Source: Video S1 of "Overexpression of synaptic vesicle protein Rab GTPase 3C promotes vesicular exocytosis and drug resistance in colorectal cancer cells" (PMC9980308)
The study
The authors change the level of RAB3C, a small Rab GTPase, in human colorectal cancer cell lines and examine vesicle formation, exosome release and drug response.

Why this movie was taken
It is the control recording for nanoparticle tracking analysis of extracellular vesicles from CX-1 cells, to be set beside a recording from RAB3C-overexpressing cells. No cells are filmed. Vesicles purified from culture medium are diluted in particle-free PBS and viewed in a NanoSight NS300 with a 488 nm laser and a CMOS camera. No fluorescent marker is mentioned for this assay; in this method particles show up by the laser light they scatter. Single greyscale panel, 640 by 480 pixels. The clip is captioned as 10 s; the methods describe 60 s captures at 30 frames per second. No scale bar or clock.

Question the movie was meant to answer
How many particles does the control sample contain, and how do they look and move in the field?

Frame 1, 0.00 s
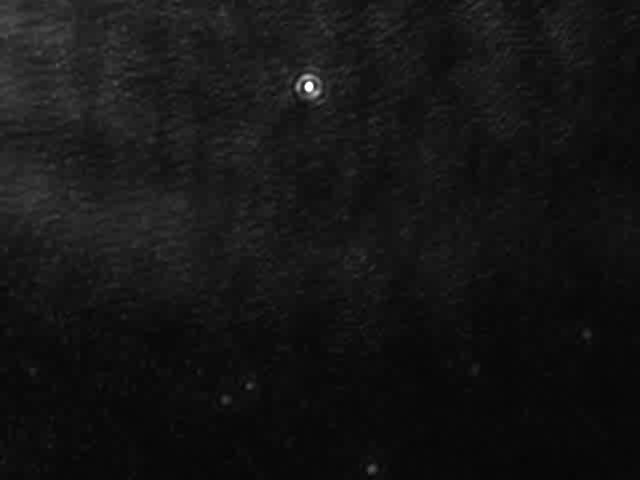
The system is the output of vesicle secretion by CX-1 colorectal cancer cells, separated from the cells and suspended in buffer. Cells release exosomes when multivesicular bodies fuse with the plasma membrane, and bud larger vesicles directly from their surface. Rab GTPases guide such carriers to their target membranes, and RAB3 proteins are known from other work to act in regulated exocytosis near the plasma membrane. The experiment asks whether extra RAB3C changes vesicle release; this control sets the baseline. Once in buffer, vesicles have no motor, so water molecules jostle them and smaller ones should diffuse faster, which is how tracking yields size.

At the start the control suspension is sparse: one particle scatters very strongly, with diffraction rings around its core, and about half a dozen others are faint points. Because scattering climbs steeply with diameter for particles this small, the bright one is probably a large vesicle or a clump of vesicles, though a protein aggregate or contaminant would look alike; its rings do not outline a membrane. The faint points are plausible exosome-sized vesicles, but scatter alone cannot identify them. The uneven haze may hide weaker scatterers, so this count is a minimum. Movement cannot yet be judged.

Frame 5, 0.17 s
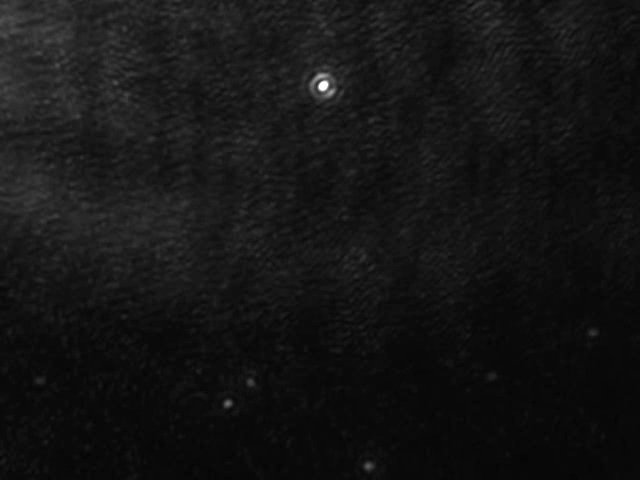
The vesicles are now visibly being jostled by the buffer: each particle takes its own path, as expected for Brownian motion without a motor. Two close neighbours shift in roughly opposite directions across their short separation, and the particle at the lower edge moves against the sideways trend of the others. Most particles do gain some ground toward the same side, so a weak flow may be added to the diffusion, but seven particles over so short a time cannot settle this.

The strongest scatterer moves almost as far as the most mobile faint one, in uneven steps. A large particle should diffuse slowly, so either flow carries it, this is a chance run, or its brightness overstates its size. It dims and recovers, and one faint neighbour also fluctuates, probably as they shift in depth within the beam.

The same seven particles remain, so the count is unchanged and still low.

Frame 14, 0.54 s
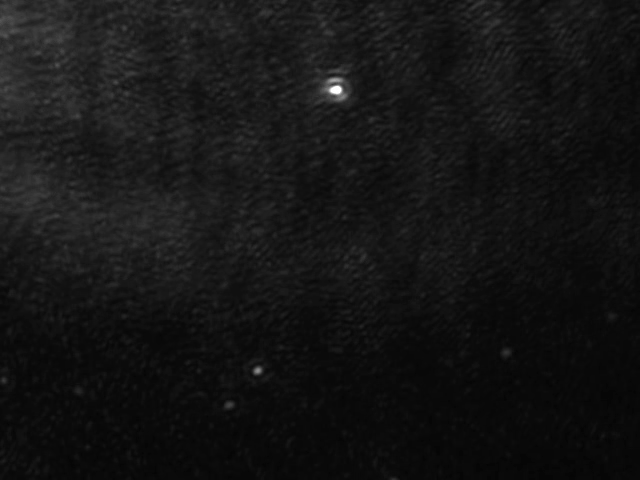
Flow now looks like a real part of the motion: all seven vesicles or other particles carried over from the previous note have gained ground toward the same side, although by very different amounts. Brownian jostling still separates their paths. The two particles nearest the right edge climb and the leftmost tracked one sinks, while the close pair moves apart, so those two are probably separate vesicles rather than a tethered doublet.

The strongest scatterer gains slightly less than the average of the seven this time, so shared flow or a chance run can account for its earlier mobility. Its individual steps along the flow are still about as uneven as those of several faint particles, with brief reversals, so nothing yet marks it as a slow diffuser and hence a large particle. Its lopsided rings probably reflect a change in depth or motion during exposure, not a change in vesicle shape.

One faint particle is leaving past the lower edge as another enters from the left, so the count holds at about seven. One member of the pair nearly fades, then partly recovers, showing how vesicles can be missed without leaving.

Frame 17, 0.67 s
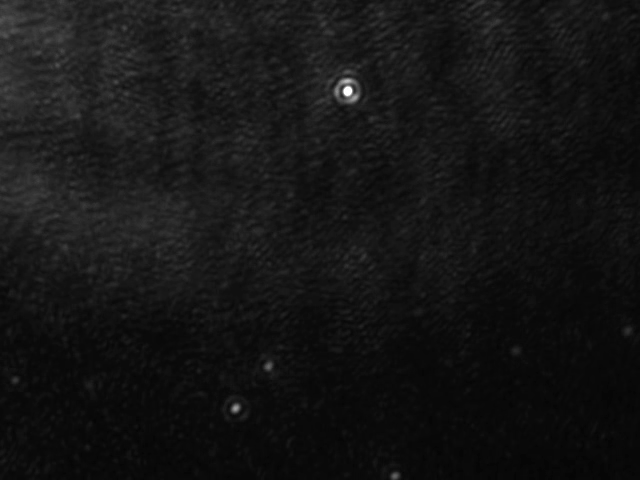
The buffer is carrying the vesicles along in a shared drift while Brownian collisions still scatter their individual paths. The strongest scatterer advances in three nearly equal steps with only a small dip, but the lower member of the close pair and the lower-edge particle, both fainter, step just as evenly. Such evenness over an eighth of a second is therefore no sign of a large particle. The upper member of the pair, by contrast, advances, then slips back and climbs, and the particle nearest the right edge reverses its earlier climb and sinks, which argues against self-propulsion or a fixed course. Size must come from the jitter left after drift is subtracted, over much longer tracks.

The pair separates further, strengthening the case for two free vesicles. Its lower member brightens as the upper one dims, and the strongest scatterer fades and recovers, probably as each changes depth in the beam, so brightness at one moment is a poor guide to size.

The particle I described as leaving past the lower edge has drifted back in, with little sideways gain, while a faint one on the left is almost lost. The count stays near seven clear particles.

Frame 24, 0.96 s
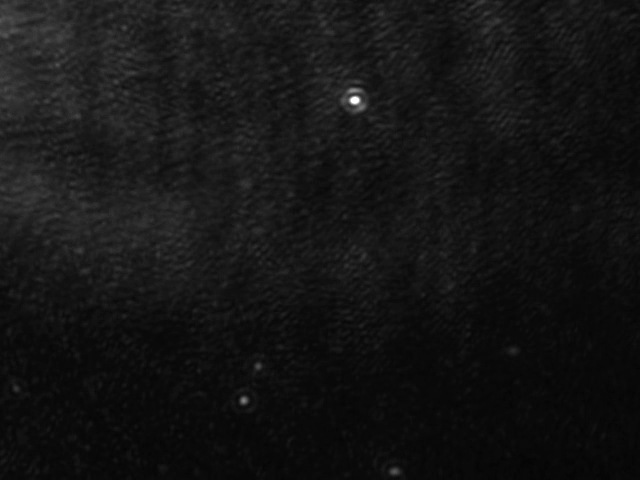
Brownian collisions hide the flow in this interval: the particles share a sideways drift through about the first half, then as a group make no further headway. The strongest scatterer advances, then slips back, the upper member of the close pair reverses more strongly, and the faint particle to their right ends almost where it began. This could be a brief lull in the flow, but six particles followed for a sixth of a second can also stall together by chance, so drift should be estimated over many particles and frames.

The strongest scatterer also sinks in small, mostly steady steps, so its level path earlier was not a lasting property. Vesicles settle far too slowly to explain this, and others climb, so it is probably a diffusive run or local flow; a dense contaminant remains possible.

The pair now closes its gap, again through independent steps, which is chance approach rather than evidence of attraction.

The rightmost particle is lost at the edge, leaving about six countable ones. A barely visible patch below the strongest scatterer appears only at the end, too briefly to count as a vesicle.

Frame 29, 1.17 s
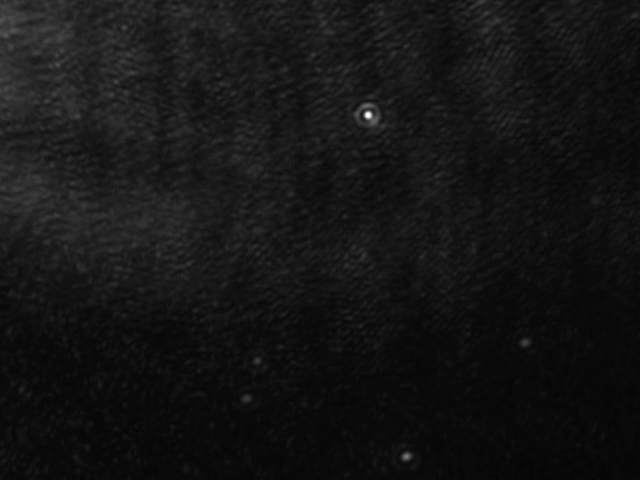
Brownian motion continues on top of a drift too weak to show in every track over so short a time. The strongest scatterer, the lower-edge particle and the faint particle to the right of the pair all end further along the shared direction, while the pair gains almost nothing.

The vertical paths diverge: the strongest scatterer rises slightly, then sinks in growing steps after its sideways advance stalls, while the lower-edge particle and the one right of the pair climb. A uniform vertical current cannot explain this. The pause also weakens steady settling, and my earlier suggestion of a dense contaminant, leaving a chance run or local flow more likely.

Its core stretches briefly, then rounds up, probably from movement during exposure, though a tumbling irregular clump could look similar.

The pair approaches, then separates beyond its starting gap as its upper member reverses, so the encounter produced no lasting attachment.

Five particles remain clear, with the leftmost one barely detectable and no clear newcomer, so the control field stays sparse.

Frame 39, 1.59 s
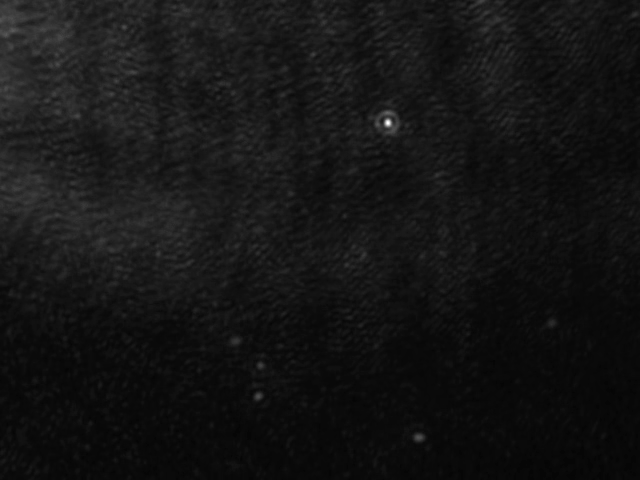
The shared drift continues through strong Brownian jostling. The vesicles or other particles mostly jostle in place at first, then the strongest scatterer and the particle to the right of the pair jump forward almost together; a stronger flow could do this, but so could chance, since the pair's upper member slips back over the same moment. All five end further along the shared direction, though that upper member has barely gained, showing how far Brownian steps can mask flow over so short a track.

The strongest scatterer first rises, then sinks unevenly, while the lower-edge and right-hand particles climb, which still fits neither a uniform vertical current nor steady settling. Its core stretches vertically as it moves up and back, then rounds up again; this strengthens motion during exposure as the cause, though tumbling remains possible. The pair draws closer without joining.

A sixth particle emerges faintly above and left of the pair and persists, away from any edge, so it probably diffused into the lit depth. It is not the nearly lost leftmost particle, which was still near the left edge about a quarter of a second earlier, almost a third of the field away. The count thus reflects vesicles currently within the beam, and the field remains sparse.

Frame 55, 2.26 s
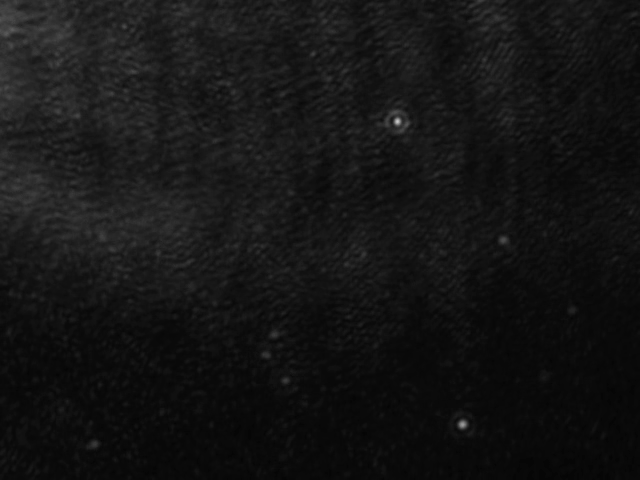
Flow and Brownian jostling are both still moving the vesicles: all six followed particles end further along the shared drift, but the pair's upper member and the strongest scatterer gain little, while the lower-edge particle and the recent arrival travel far. The strongest scatterer advances sharply, slips back, then advances again, and its backward step is not shared by the others, so flow reversal cannot explain it. It jitters from frame to frame about as much as its faint neighbours, so it is not diffusing slowly and its brightness may overstate its size.

The recent arrival drifts past the pair's upper member, comes very close, then moves on, showing no lasting attachment. The pair's lower member briefly flares and fades, and the lower-edge particle brightens and gains a ring, both probably as depth in the beam changes.

Another particle enters from the lower edge and climbs, and one appears within the right half, probably from another depth. The count rises to about eight, plus a doubtful faint patch: exchange with surrounding buffer, not new secretion, since no cells are present.

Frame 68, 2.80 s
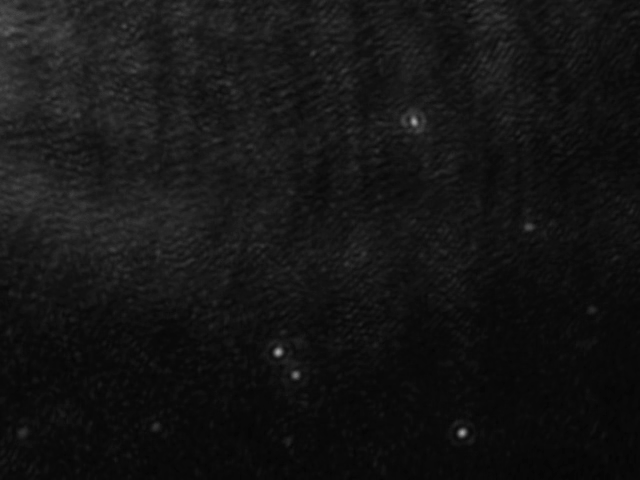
Brownian motion and flow are moving the vesicles and other particles through the uneven light as well as across the field. The initially strongest scatterer dims sharply and is outshone by the lower-edge particle before recovering, while one member of the central cluster brightens until it too shows a ring. Since scattering ranks change within half a second, probably through changes in depth, my opening suggestion that the brightest particle is a large vesicle or clump has weak support; size needs the diffusion track.

Most of the shared advance comes early and then slows, although the faint rightmost particle keeps gaining. The lower-edge particle jitters and sinks with almost no net sideways gain.

The cluster's upper-right particle nearly vanishes as the other two stay separate, showing no joining. Toward the lower left, the earlier particle fades while another appears ahead of it, so linking them would give a false jump. Another appears near the left edge and climbs. With the doubtful patch gone, about eight remain: turnover with little net change.

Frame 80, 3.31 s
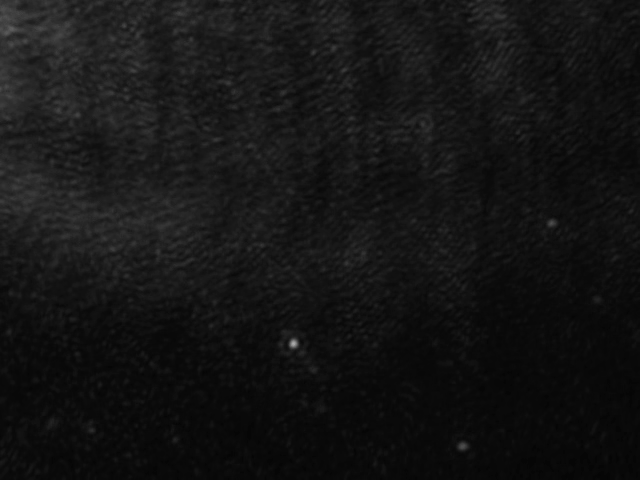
The suspended vesicles and other particles are dropping in and out of detection as buffer flow and Brownian jostling probably carry them through the thin lit, focused layer. The initially strongest scatterer brightens briefly, then fades over about a third of a second to a faint ring without a bright core, while staying near its track. That fits a change in depth better than sideways exit. Disruption of the particle cannot be excluded, but nothing shows it. The lower cluster member also loses most of its signal but remains faintly traceable beside its neighbour, so this is not evidence of fusion.

The upper cluster member barely advances until late, then gains ground, whereas the lower-edge particle sinks, dims and slips back after a small advance. Flow alone cannot explain these opposed paths.

Only about four particles are readily countable now, with several weak ones still traceable and a possible newcomer at the lower left. The visible count has fallen through detectability, not a demonstrated loss of vesicles, so comparing samples requires many frames and matched detection thresholds.

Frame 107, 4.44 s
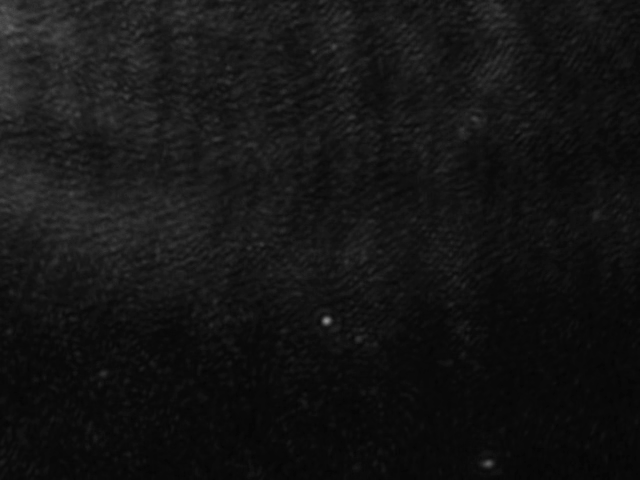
Flow and Brownian jostling keep moving the particles, but fewer now scatter clearly from the detectable layer. The upper cluster member advances and climbs almost steadily before stalling. The lower-edge particle first slips back, then gains ground and sinks, so their shared drift shows only after its early reversal.

The initially strongest scatterer advances as a faint ring without regaining its bright core. That trackable ring supports loss of focus or light rather than exit or disruption. A weak patch appears beside it early and again late, but could be another vesicle or background. The lower cluster member also flickers in and out and ends still separate from its neighbour, further evidence against fusion.

The clear particle on the right vanishes well inside the field, probably by changing depth. A faint one later appears nearby, but the gap makes identity uncertain. A weak particle at the lower left climbs late.

Only two are now clear, with roughly four or five weak candidates. This lower visible count still does not measure vesicle concentration, and such gaps would shorten the tracks used for sizing.

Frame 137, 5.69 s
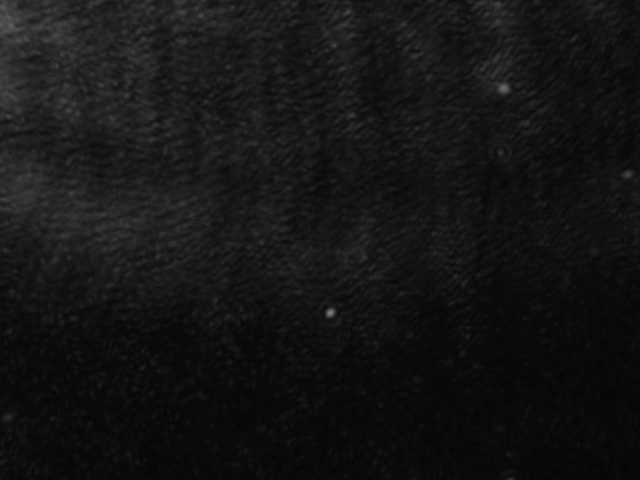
Exchange in depth is now replenishing the visible population: a bright particle becomes clear inside the upper right of the field, without crossing an edge, and persists. The climbing right-hand particle also brightens and advances, with about three now clear, plus the initially strongest scatterer as a faint ring, a sliver at the lower edge and a faint one at the far left.

The initially strongest scatterer regains a core within its rings, nearly vanishes, then reappears further along its advancing, sinking track. This further supports an intact particle moving through focus or light, and makes disruption unlikely.

The upper cluster member advances, slips back, recovers and finally climbs, ending with almost no sideways gain, so Brownian steps or local flow nearly cancel the drift. Its brief elongation again reverses, fitting movement during exposure. Its lower neighbour is lost from detection, with no sign of joining.

The field stays sparse; the recovered count reflects exchange and detectability, not new release.

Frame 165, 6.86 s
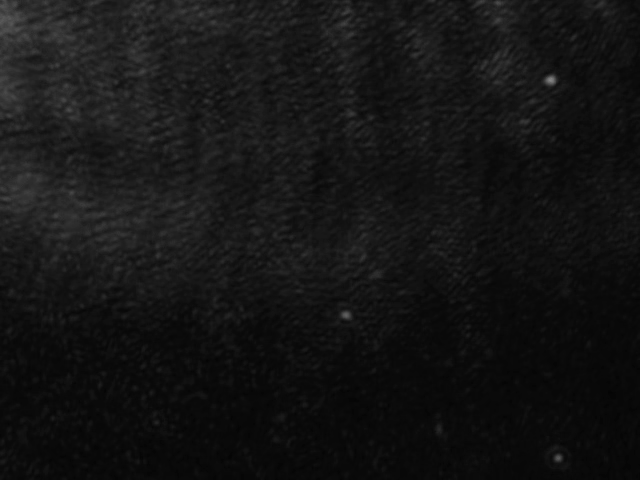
Brownian motion and flow now separate two particles of similar brightness. The upper-right one gains ground almost throughout, while the central one advances, slips back, advances and slips back again, for a much smaller net gain. Its last reversal comes as the upper-right and lower-edge particles still advance, so a field-wide flow reversal cannot explain it. The central particle's frame-to-frame jitter is also about twice as strong once drift is removed, which a smooth local flow would not produce. It may be smaller and diffuse faster, although just over a second of track leaves the ratio uncertain.

The initially strongest scatterer sinks further as a faint ring, then is lost well inside the field, most likely to depth. The far-right particle probably exits past the nearby edge.

The sliver at the lower edge enters fully, climbs and brightens until rings surround its core, then levels off. A fainter particle to its left also rises and ends elongated and weak.

Three particles are clear and one is faint, so gains and losses keep the control field sparse.

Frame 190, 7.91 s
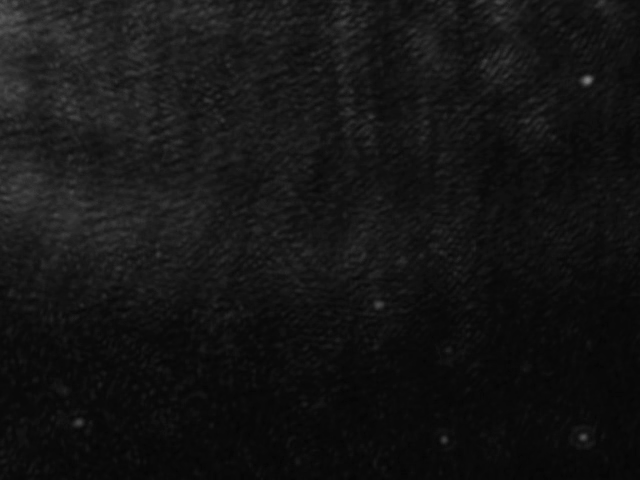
Brownian collisions now distinguish the particles more clearly than their net drift does. The central and upper-right particles end with almost equal gains along the flow, so the central one's small gain in my last note was not a lasting property. Its path is still rougher: it sinks with almost no advance, climbs sharply, then advances while sinking and climbing again, whereas the upper-right one wanders little vertically. Larger residual jitter suggests faster diffusion and perhaps a smaller size, although the central particle briefly becomes bright enough to show rings before dimming again. Both tracks are short.

The lower-right particle slips back, then advances and climbs quickly; its core elongates along the climb and rounds up again, as expected from movement during exposure. The faint one beside it sinks slowly and gains little.

Another particle appears inside the lower left and persists, probably from another depth. Five are now clear, with a few doubtful faint spots: the control field remains sparse.

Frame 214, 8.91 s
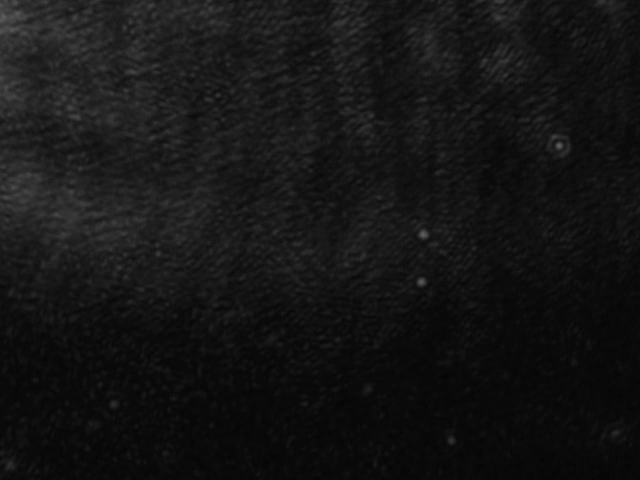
The suspended particles are being replaced both along the flow and through depth. The upper-right one speeds up along the drift and leaves at the nearby edge, while another fades in well inside the field and soon gains a bright core with rings. It was probably already in the buffer and moved into the lit layer.

The central particle dims as another appears above it, and a lower one becomes visible soon after. The lower one fits the original's earlier small steps better, so the upper is probably a newcomer. The two come closer, then separate without joining. This gap weakens any size estimate from the central track.

The lower-right particle dims, slips back and partly recovers, while its lower-edge neighbour jitters with little net gain. At the lower left, one particle fades as another appears close by, again risking a false link.

About four are clear, with about four fainter candidates: still sparse.

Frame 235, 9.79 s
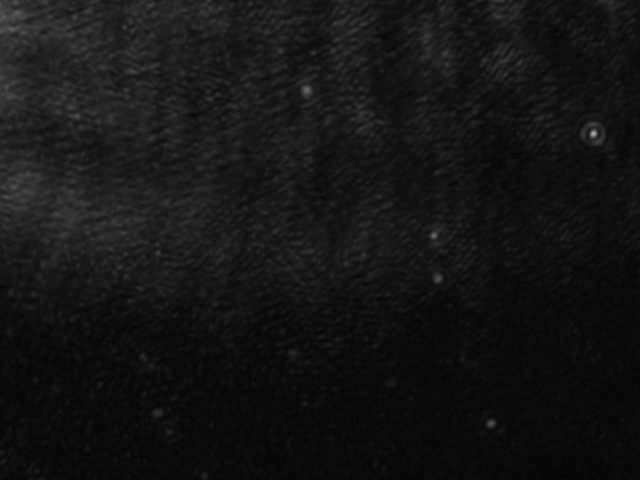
Brownian jostling on a shared drift still governs the vesicles or other particles as the clip nears its end. Of the clear particles, the ringed one on the right and the former lower-edge neighbour of the lower-right particle travel furthest along the drift, with a late climb. The central two slip back at different times, then advance with those two at the end. In the last fifth of a second every particle that can be followed gains ground, at about twice the earlier average rate; the flow may have strengthened briefly, but so few tracks can also coincide by chance.

The upper central particle climbs, then drops to its starting height, and the gap to its neighbour widens before ending narrower than at first, with no joining. The ringed particle almost vanishes, recovers and keeps fluctuating along a continuous, jittering track, so it stays intact while its detected light changes, probably with depth.

The faint lower-right edge particle exits, while another appears inside the upper field and persists, probably from another depth. About five are clear, with a handful of faint candidates at the lower left and centre. Over the clip, the control field stays sparse, but concentration also depends on dilution and detection threshold, and scatter cannot tell exosomes from contaminants.

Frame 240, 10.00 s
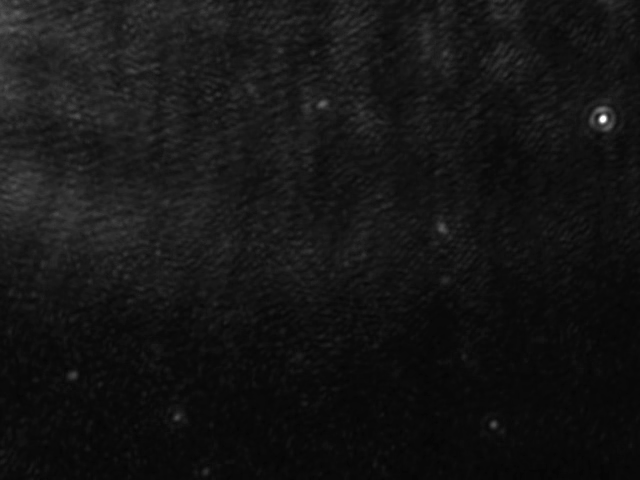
Brownian collisions and the weak shared flow are still competing as the clip ends. The upper-field particle drops quickly with a small backward slip, then advances, while the ringed one climbs, slips back slightly and jumps ahead in the last step. In that same step the upper central particle reverses and stretches, so the flow itself has not reversed. The lower-right particle jitters with almost no net gain, and the two central ones stay separate.

The ringed particle dims with a stretched core, then brightens more than before within about a tenth of a second. Motion during exposure plus a change in depth could explain this; a tumbling, irregular clump remains possible.

The lower central particle fades, while one near the left brightens as it climbs, well inside the edge and so probably from another depth. About six are clear, with one or two faint: sparse to the end. Ten seconds show the baseline; whether RAB3C raises release requires the matched recording.

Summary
CX-1 cells had already secreted these vesicles, so the movie shows their behaviour in buffer, not release. Water molecules jostle each vesicle, with smaller ones expected to diffuse faster, while a weak flow carries all of them, on average by about one-twentieth of the field width per second and slightly upward. The drift was clear by 0.54 s. Individual particles, and once the whole small group (by 0.96 s), paused or slipped back, but over the clip these pauses are no more than Brownian motion on a nearly steady flow can give. Independent reversals, such as that of the central particle by 6.86 s, show that Brownian part. Particles also came and went inside the field, probably by changing depth in the lit layer. The strongest scatterer dimmed by 2.80 s, became a faint ring by 3.31 s, briefly regained its core by 5.69 s and was lost by 6.86 s. Another bright, ringed particle appeared by 8.91 s. The clear count ran from about seven to eight at 2.26–2.80 s, two at 4.44 s and six at 10.00 s, so turnover kept the suspension sparse throughout.

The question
Partly answered. The control field holds few detectable particles, roughly two to eight at a time and about five on average. That is thin for this method: one study of colorectal cancer and glioblastoma vesicles on the same instrument model adjusted samples to 30–100 per frame (PMC8875573). Most are faint points, while a few become bright and ringed (0.00, 0.96 and 10.00 s). They move by Brownian jitter on a weak shared drift. Appearance and movement are therefore clear, but the total is not: sampled volume, dilution and detection threshold are not given, and haze may hide weak scatterers. Scatter cannot separate exosomes from other particles. In the companion RAB3C recording, the same detection rule finds about three and a half times as many particles per frame, with almost no drift. One clip of each, with unknown dilution and a different flow, cannot show that RAB3C raises release.

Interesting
First, vesicles approached closely without lasting attachment (0.96–1.17, 2.26 and 8.91 s). Their surfaces may resist clumping in PBS, but separation in depth could mimic close contact. Confidence is low; count encounters in three dimensions while varying salt or removing surface proteins.

Second, a few particles scattered far more strongly than the rest (0.00 and 10.00 s). The first of these nevertheless jittered about as much as its faint neighbours, so it is probably not much larger; scatter rises so steeply with diameter that a modest size difference, or better light, could suffice. A contaminant remains possible. Long drift-corrected tracks, electron microscopy, membrane dye and detergent treatment would help separate these.

Third, the central particle jittered more than the similarly bright upper-right one (6.86–7.91 s): more than twofold in the seconds compared, and about 1.4-fold over their full tracks up to 8.5–8.7 s. It may be smaller yet scatter as much, for example through denser cargo or a protein coat, or simply be better lit. Confidence is low to moderate, because the central particle's own jitter was weaker earlier in the clip. Long tracks in still buffer, with calibrated scatter and known-size beads, would test it.

